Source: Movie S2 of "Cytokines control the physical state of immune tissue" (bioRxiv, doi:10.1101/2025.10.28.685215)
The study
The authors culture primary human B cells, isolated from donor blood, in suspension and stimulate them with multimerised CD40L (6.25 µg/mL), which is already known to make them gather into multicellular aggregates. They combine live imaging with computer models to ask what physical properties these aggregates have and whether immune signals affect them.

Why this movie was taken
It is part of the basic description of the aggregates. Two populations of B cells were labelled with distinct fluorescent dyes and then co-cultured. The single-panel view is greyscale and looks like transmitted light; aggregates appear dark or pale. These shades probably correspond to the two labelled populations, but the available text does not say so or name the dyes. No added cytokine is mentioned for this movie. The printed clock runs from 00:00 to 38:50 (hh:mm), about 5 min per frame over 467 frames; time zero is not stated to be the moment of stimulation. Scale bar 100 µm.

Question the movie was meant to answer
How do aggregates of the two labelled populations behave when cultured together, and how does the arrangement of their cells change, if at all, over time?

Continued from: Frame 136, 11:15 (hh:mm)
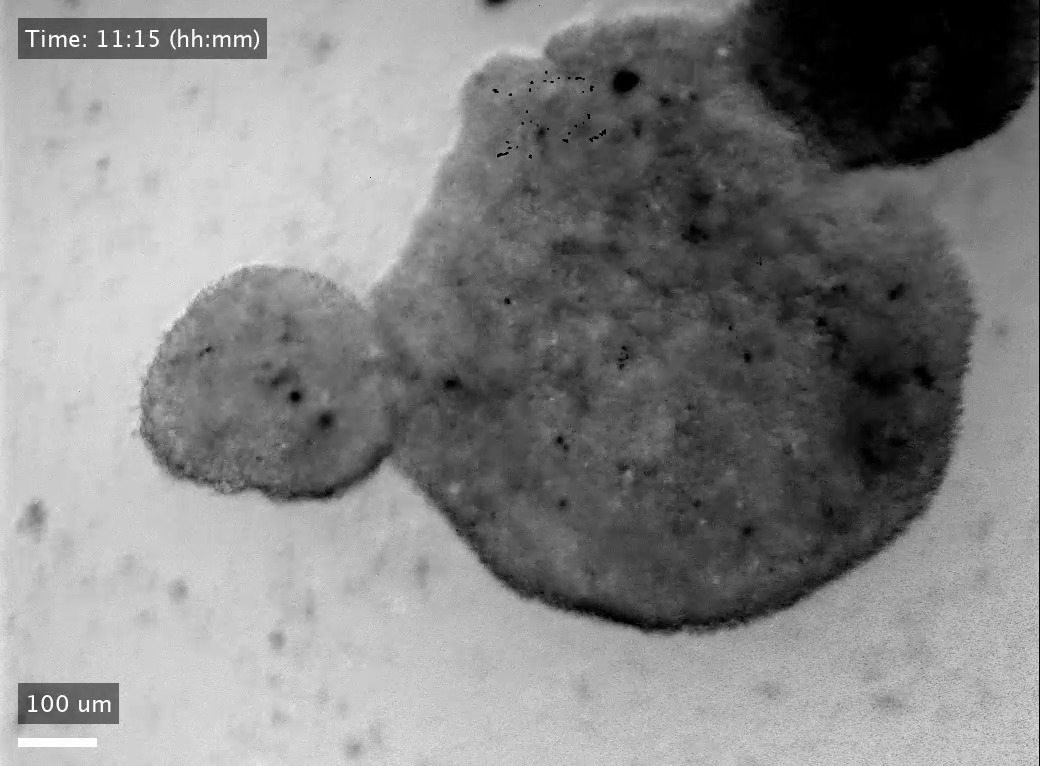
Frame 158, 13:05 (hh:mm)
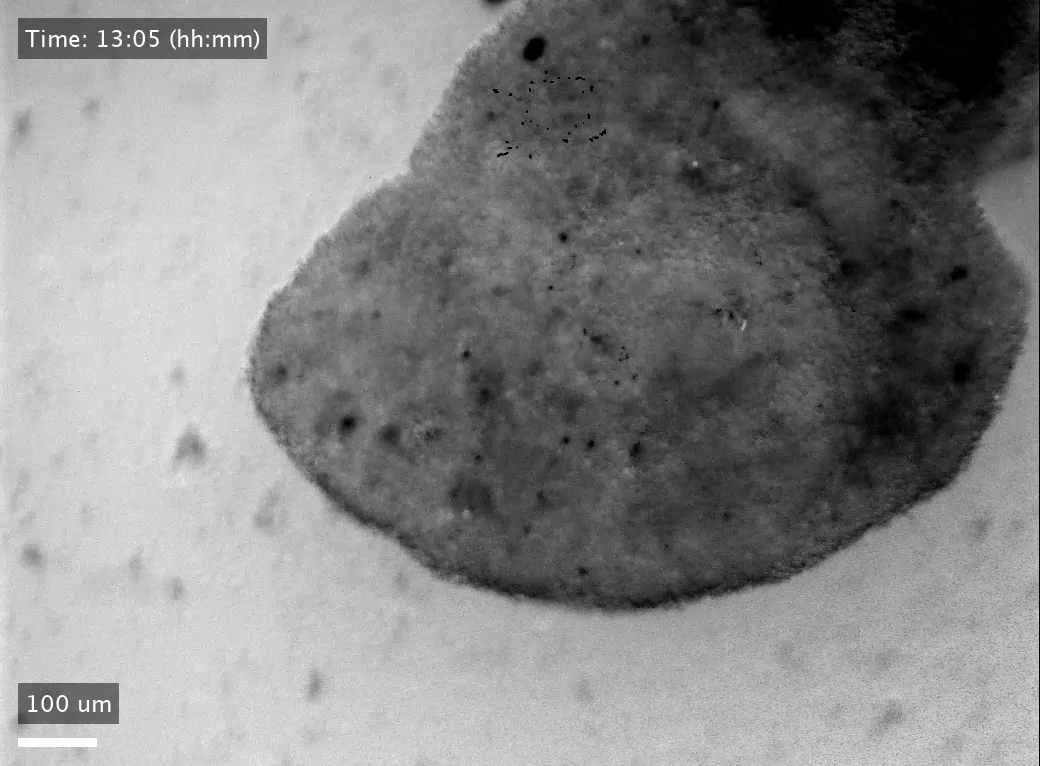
The large B cell mass absorbs the smaller aggregate by the same fast-then-slow fusion, and the absorbed tissue stretches and then shortens as it is taken in. The neck widens from about 190 to 285 µm by 11:35, its clefts are nearly filled by 11:50, and by 12:30 only a blunt wedge remains. The combined width shortens more gradually, from about 1050 to 985 µm, as the protruding end draws in. Tension probably fills the sharp clefts first, while wider relaxation needs cells to rearrange over longer distances.

The smaller aggregate's two prominent inclusions separate from about 50 to 95 µm between 11:15 and 11:50, as the one nearer the junction is drawn toward the large mass. They then close again to about 55 µm by 13:05 while their axis tilts. Tissue therefore probably flows into the filling junction and is later compressed as the end retracts, so it deforms internally and does not move as a rigid block; turning in depth could contribute. Two markers cannot show whether individual cells exchange neighbours.

The granular dark aggregate is probably fusing, not merely overlapping: its smooth edge becomes a broad, ragged, mottled border, and dark patches extend into the mass by 12:30–12:45. This resembles early cell exchange, although overlying tissue could contribute. A cleft remains on its outer side, and the older dark flank domain persists.

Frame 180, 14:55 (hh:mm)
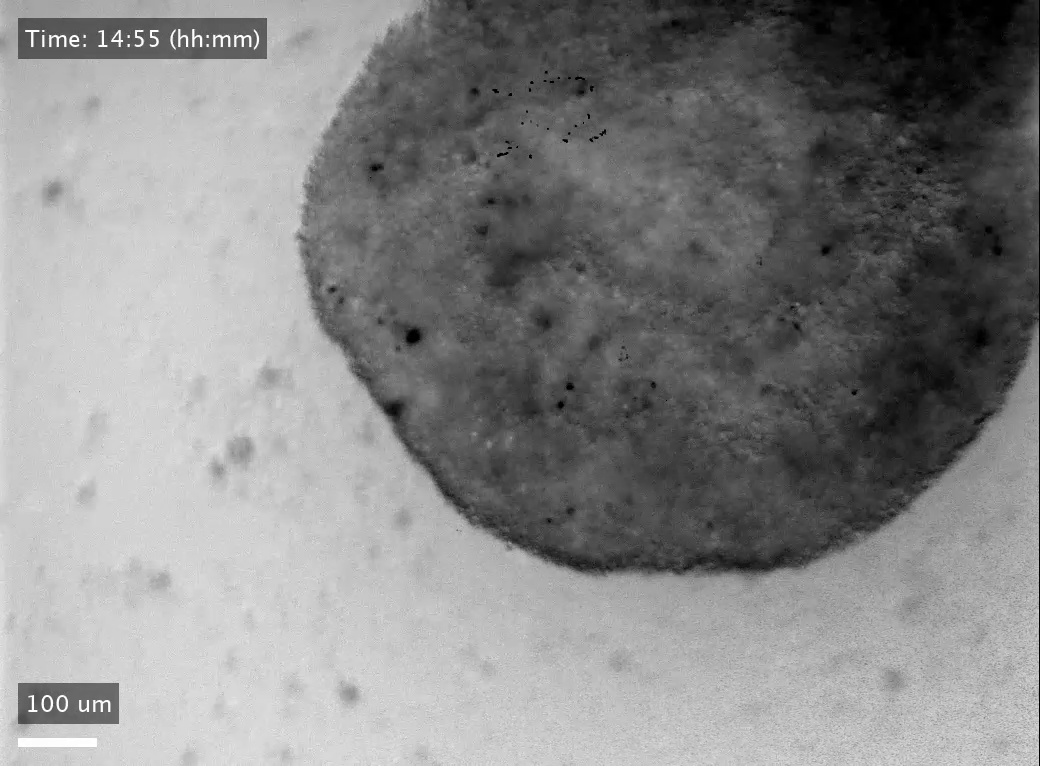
The large B cell mass is smoothing away its remaining lobed shape, with clear internal rearrangement. The notch on its upper left flank is shallow by 13:40, nearly straight by 14:00 and replaced by a convex edge by 14:35. The absorbed aggregate's blunt wedge also broadens into an arc, although the lower left flank stays flattened. Drift toward the field edge may hide part of the right-hand cleft's closure and prevents a full size measurement.

The absorbed aggregate's tissue keeps deforming: its two prominent inclusions swing from side by side to nearly one above the other, and separate again from about 55 to 100 µm as one reaches the rim by 14:35–14:55. This probably reflects shear as tissue flows toward filled notches, but the particle at the rim may instead be squeezed outward on its own; turning in depth could contribute.

The granular dark aggregate's border blurs further, and the pale pocket against it fades by about 14:20, fitting continued fusion and possibly cell exchange. Its dark core and the older dark flank persist, so mixing still lags behind rounding.

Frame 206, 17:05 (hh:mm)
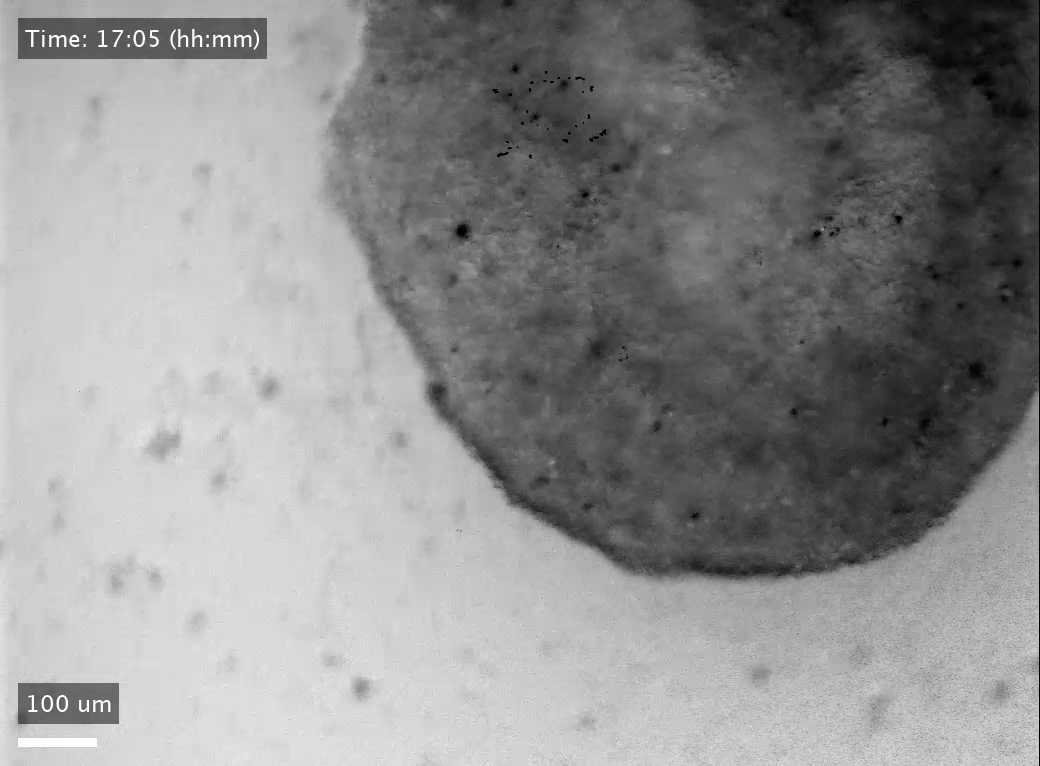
The B cell mass keeps deforming internally after its fusion clefts have closed, as expected of a tissue whose cells still slip past one another. The prominent inclusion near the absorbed aggregate's flank moves steadily by about 145 µm, roughly 1 µm/min, along the flank and slightly away from the rim. Collective flow or turning of the whole mass could carry it.

Its former partner leaves the rim and lies just outside the tissue by 15:10–15:15, in softer focus. It had moved inside the absorbed aggregate for hours, so the surface probably shed it, although it could have ridden along the edge at another depth. The body touches the rim again from about 16:20 and now forms a bump, without visible merging.

Rounding is uneven. The lower left flank's concavity straightens by about 16:00 but stays flat, while a pale, soft-focused shoulder appears above it, probably tissue turning into view. The central pale domain becomes a compact oval by 16:20, then fades into a diffuse streak by 17:05. Cell interspersion or movement in depth could explain this; dark domains persist, so mixing remains incomplete.

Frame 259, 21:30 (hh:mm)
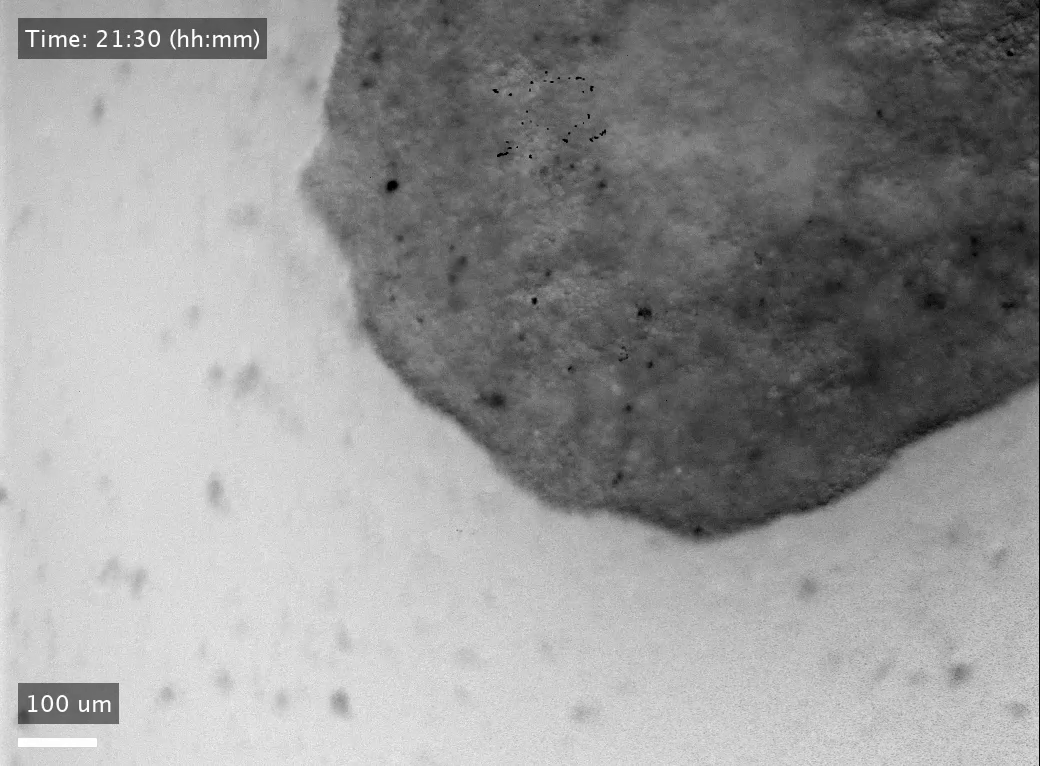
The B cell mass stays deformable but does not settle into a sphere. Its broad lower arc narrows to a blunt point, while the right flank becomes shallowly concave by 20:45. A pale point emerges on the upper left flank around 20:45 and is larger by 21:30. Simple surface tension would erase these features, so uneven tissue may be turning into view, or motile cells may be pushing the surface out. Fusion beyond the field edge could also pull on this part.

The prominent inclusion moves a net 105 µm or so, averaging about 0.4 µm/min, slower than before. Its distance from the rim falls only from about 130 to 100 µm, which suggests that tissue and surface move largely together.

The pale domain's fading at 17:05 was probably not interspersion, because it returns as a broad patch by 18:35 with a crisp V-shaped border around 19:20. Turning or changing thickness fits better. It blurs again by 21:30, but that alone does not show mixing; the lower right tissue stays darker, so segregation persists.

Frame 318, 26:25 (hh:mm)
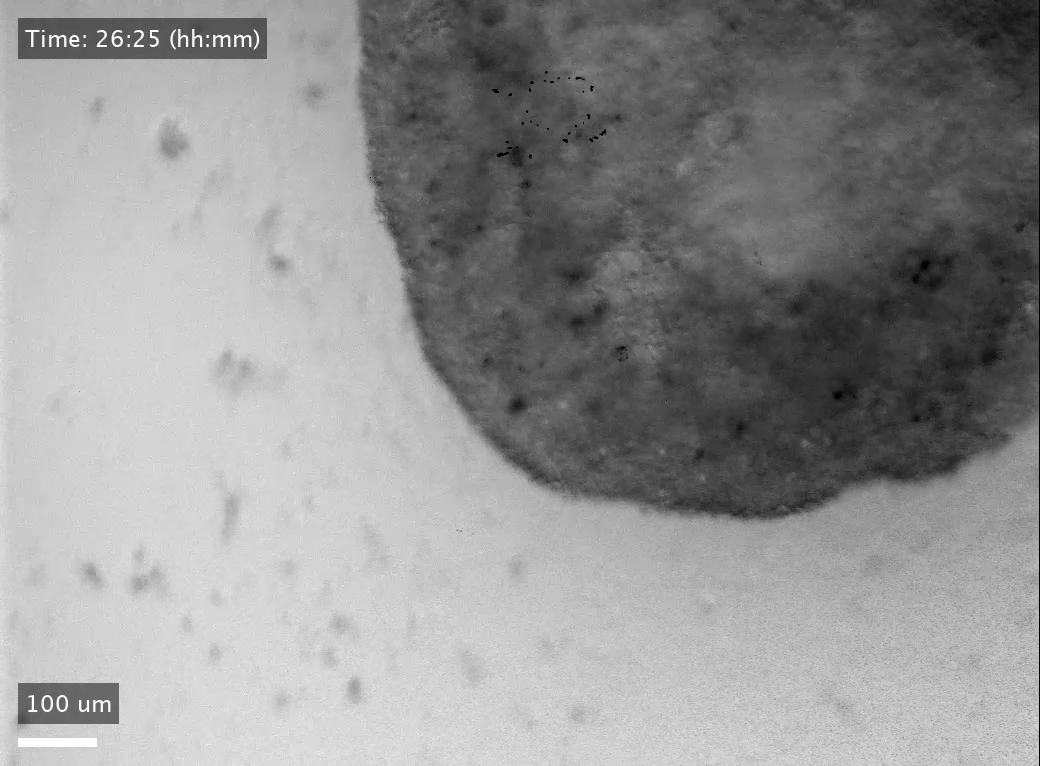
The B cell mass keeps breaking its smooth outline and then repairing it, so the tissue remains fluid without staying at a resting shape. The pale point on its left flank is gone by 22:20, and a blunt corner lower on that flank rounds off by 24:45. By 25:35 the lower left flank has gained a concave notch, which a continuous convex arc replaces by 26:25. The blunt lower point also becomes a broad arc, although a small step forms on the right. Surface tension probably drives the smoothing. Cell motility, turning, or pulling from fusion outside the field could renew the irregularities.

The pale domain sharpens into a rounded pocket cupped by dark tissue at 24:00–24:45, then its near side darkens and becomes patchy. Cells may be interspersing, but its earlier return makes turning or overlying tissue equally plausible. The broad dark region persists, so segregation outlasts repeated reshaping. Some black specks stay fixed as tissue moves past, so they are probably optical dirt, not cells.

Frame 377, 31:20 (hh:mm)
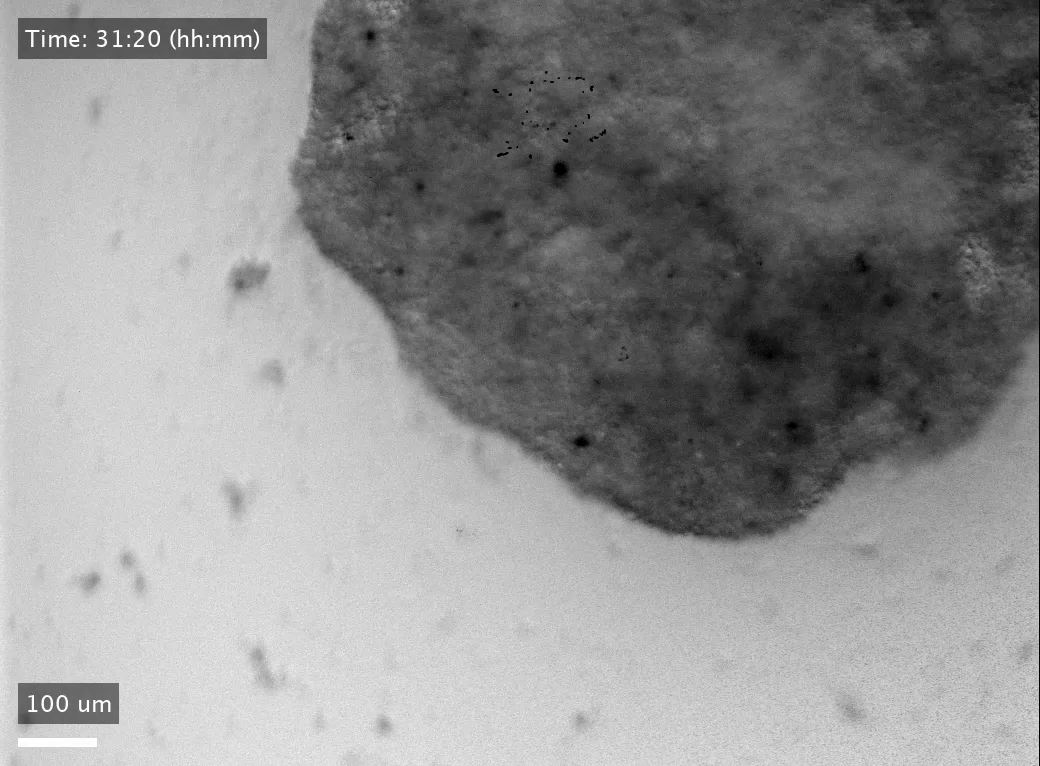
The B cell mass pushes out again between bouts of smoothing, so after a day it is still mobile tissue and not a droplet at rest. Its upper left flank bulges outward by up to about 70 µm by 28:05, and the bulge then spreads down the flank, which ends as much as 100 µm farther out by 31:20. A dent and small step lower on that flank smooth out by 29:40, but a notch forms beneath the bulge by 30:30 and broadens into a concavity as the lower end narrows into a lobe. Surface tension would oppose these shapes; motile cells, turning, or fusion outside the field could create them.

From 28:50, a newly visible dark inclusion and one near the flank both drift toward the lower right at roughly 0.3–0.4 µm/min while the bulging flank holds or advances the other way. The mass is therefore not simply drifting; collective flow or rotation fits better than independent cell wandering.

The pale domain has a crisp, cupped border at 27:15, then becomes a diffuse streak as darker tissue encroaches. Interspersion is possible, but overlying tissue could look the same. The lower dark region persists, so mixing remains incomplete.

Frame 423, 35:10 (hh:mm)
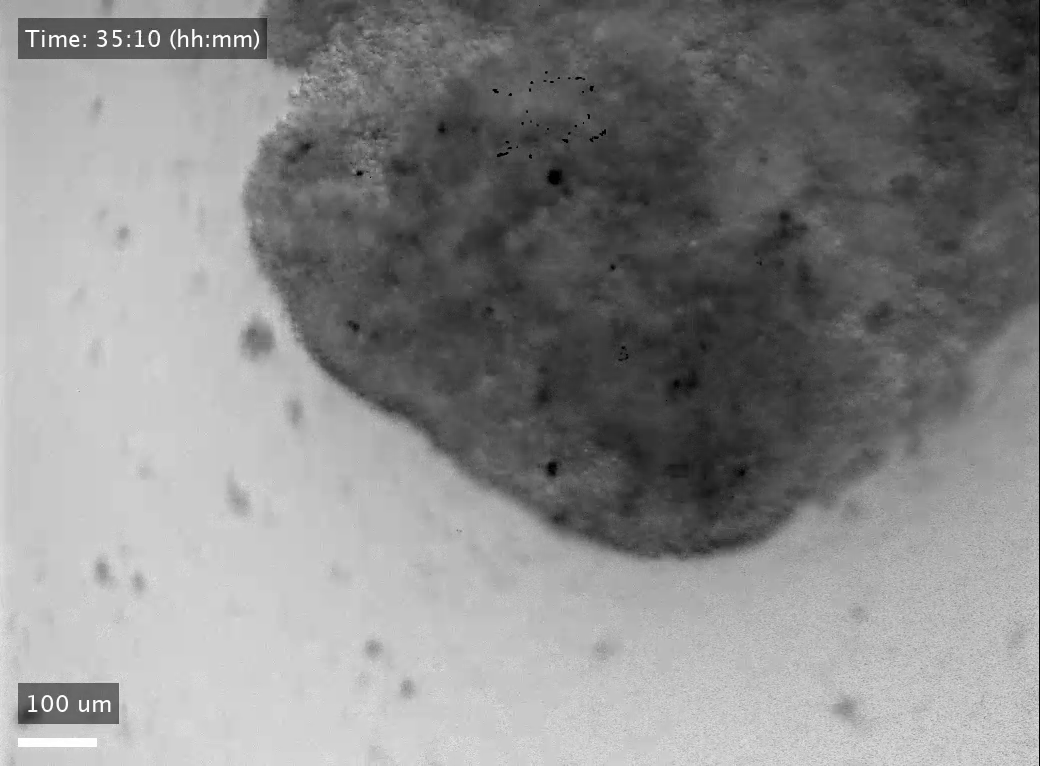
The B cell mass fills its flank hollow quickly, then pushes the flank out further, so at 35 hours its cells can still rearrange. The concavity beneath the left bulge is nearly straight by 32:35 and convex by 33:55. Tissue there ends roughly 100 µm farther out, while a shallow dent remains lower down. Tension may fill the hollow, but further bulging needs cell motility, turning or flow from outside the field.

A large inclusion behind this flank ends only about 15 µm from where it began while the rim recedes from it. The flank therefore probably spreads locally rather than the whole mass drifting.

By 35:10 granular pale tissue reaches the upper flank, and a notch separates it from a dark lobe above. This could be a newly fused aggregate or a fold turning into view.

The pale domain shrinks and loses its crisp border against the dark tissue. Interspersion or overlap in depth could explain this; the lower tissue remains darker, so mixing is still incomplete. A ragged clump outside the flank becomes rounder by 33:15, perhaps compacting, without visibly joining.

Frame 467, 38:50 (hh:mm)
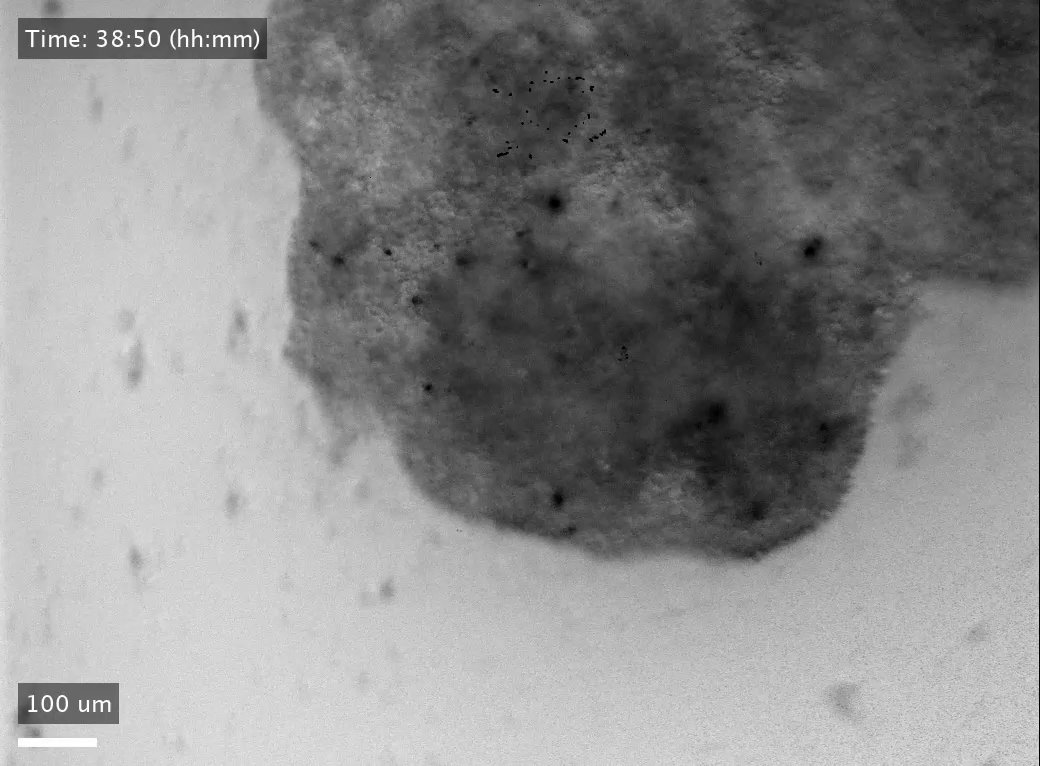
The B cell mass ends the movie still reshaping, with tissue moving along its flanks faster than its outline can round up. It also still gathers cells: the clump outside the left flank touches the rim by 35:20 and is no longer distinct by 35:40, so it was probably captured. The notch beside the upper dark lobe is nearly gone by 35:45, and pale tissue extends roughly 200 µm down the left flank by 37:00. It juts out as a ragged lobe between two clefts at 37:35; these become shallower by 38:15, though a tattered corner and step remain at 38:50. Notch filling fits fusion, but part of the pale tissue may be turning into view.

The opposite flank draws in by roughly 100 µm, carving a deep recess and leaving a blunt, square lobe. Contraction, turning or pulling from outside the field could do this, whereas surface tension alone should not. Two large inclusions, one deep and one near the lower rim, sway together and stay about 330–375 µm apart. They have kept within 320–400 µm of each other since 28:50, so this region moves coherently while its edges change.

The dark region still stands out from the pale flank. After nearly 39 hours, aggregates have fused readily, but this movie does not show complete mixing of the two populations.

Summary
CD40L-stimulated B cells form cohesive aggregates that behave like slow, viscous, living tissue. Adhesion probably provides an effective surface tension, while motile cells slip past neighbours. At 00:00, pale and dark aggregates are separate or touch along sharp borders. By 01:10 the central ones form a chain, which shortens and loses its concave waist by 03:55. Further aggregates join around 04:30 and 11:15. Each time, the neck widens within tens of minutes, then the outline relaxes over hours. The mass is nearly disc-shaped at 08:15, then spreads by about a fifth in projected area by 09:55 without visible fusion, so it may be flattening or turning. Internal borders blur more slowly than aggregates fuse: large single-shade domains at 03:55 become mottled grey with dark patches by 11:15. From about 14:55 the mass increasingly leaves the field, so its full shape is unknown. Through 38:50 its visible flanks repeatedly bulge, indent and smooth, so it stays deformable but does not settle at a resting shape.

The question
The movie answers this partly. It clearly shows that aggregates merge regardless of shade: distinct bodies at 00:00 share one smooth outline at 03:55, and another is joining at 11:15. Internal arrangement also changes. The relative spread of shades within the mass (coefficient of variation) falls from about 0.54 at 01:35 to 0.42 at 03:55, rises to about 0.57 when a dark partner joins, then falls to 0.41 by 08:15 and 0.31 by 09:55. In the visible part it levels off at roughly 0.25–0.30 after about 19 hours. Interspersion of cells is the likely cause, especially from 05:35 to 08:15, when projected area hardly changes; the later fall accompanies spreading. This does not prove that individual cells exchange neighbours, because overlap, thickness and turning also change shade in this view. Nor can the dark and pale regions at 38:50 be traced to the original populations, since other tissue joined and much lies outside the field. Complete mixing is not shown.

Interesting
First, fusion outpaces mixing, and absorbed tissue flows. When the smaller aggregate was taken in, its two inclusions moved apart from about 50 to 95 µm (11:15–11:50), then back to about 55 µm by 13:05, as if tissue stretched into the junction and was then compressed. Viscous-drop models describe spheroid fusion well in form but not always in the ranking of speeds (PMC7387529). I am fairly confident of the time lag, less so of its cause. Sparse nuclear labelling and three-dimensional tracking could compare neighbour exchange with collective displacement.

Second, the large mass keeps making bulges and recesses (09:55, 21:30, 38:50) that passive surface tension should erase, although two inclusions stay 320–400 µm apart from 28:50 to the end. In a companion recording, smaller CD40L-only aggregates end nearly round, so size or relaxation time may matter. Active motility could sustain the irregularities, but turning or off-field fusion could too; confidence is low to moderate. Whole-aggregate light-sheet imaging with and without actomyosin or Arp2/3 inhibitors would separate these.

Third, one pale aggregate lay against the smooth, very dark body for the first two hours, and another stayed beside it, on and off, for nearly three (06:55–09:45). Both parted from it, and the second probably then fused with the B cell mass within minutes of contact. The dark body is probably debris or dye, though dead or non-adhesive cells are possible; confidence is moderate. Viability dye and ICAM-1/LFA-1 staining could identify it, and LFA-1 blockade could test whether this adhesion drives fusion.

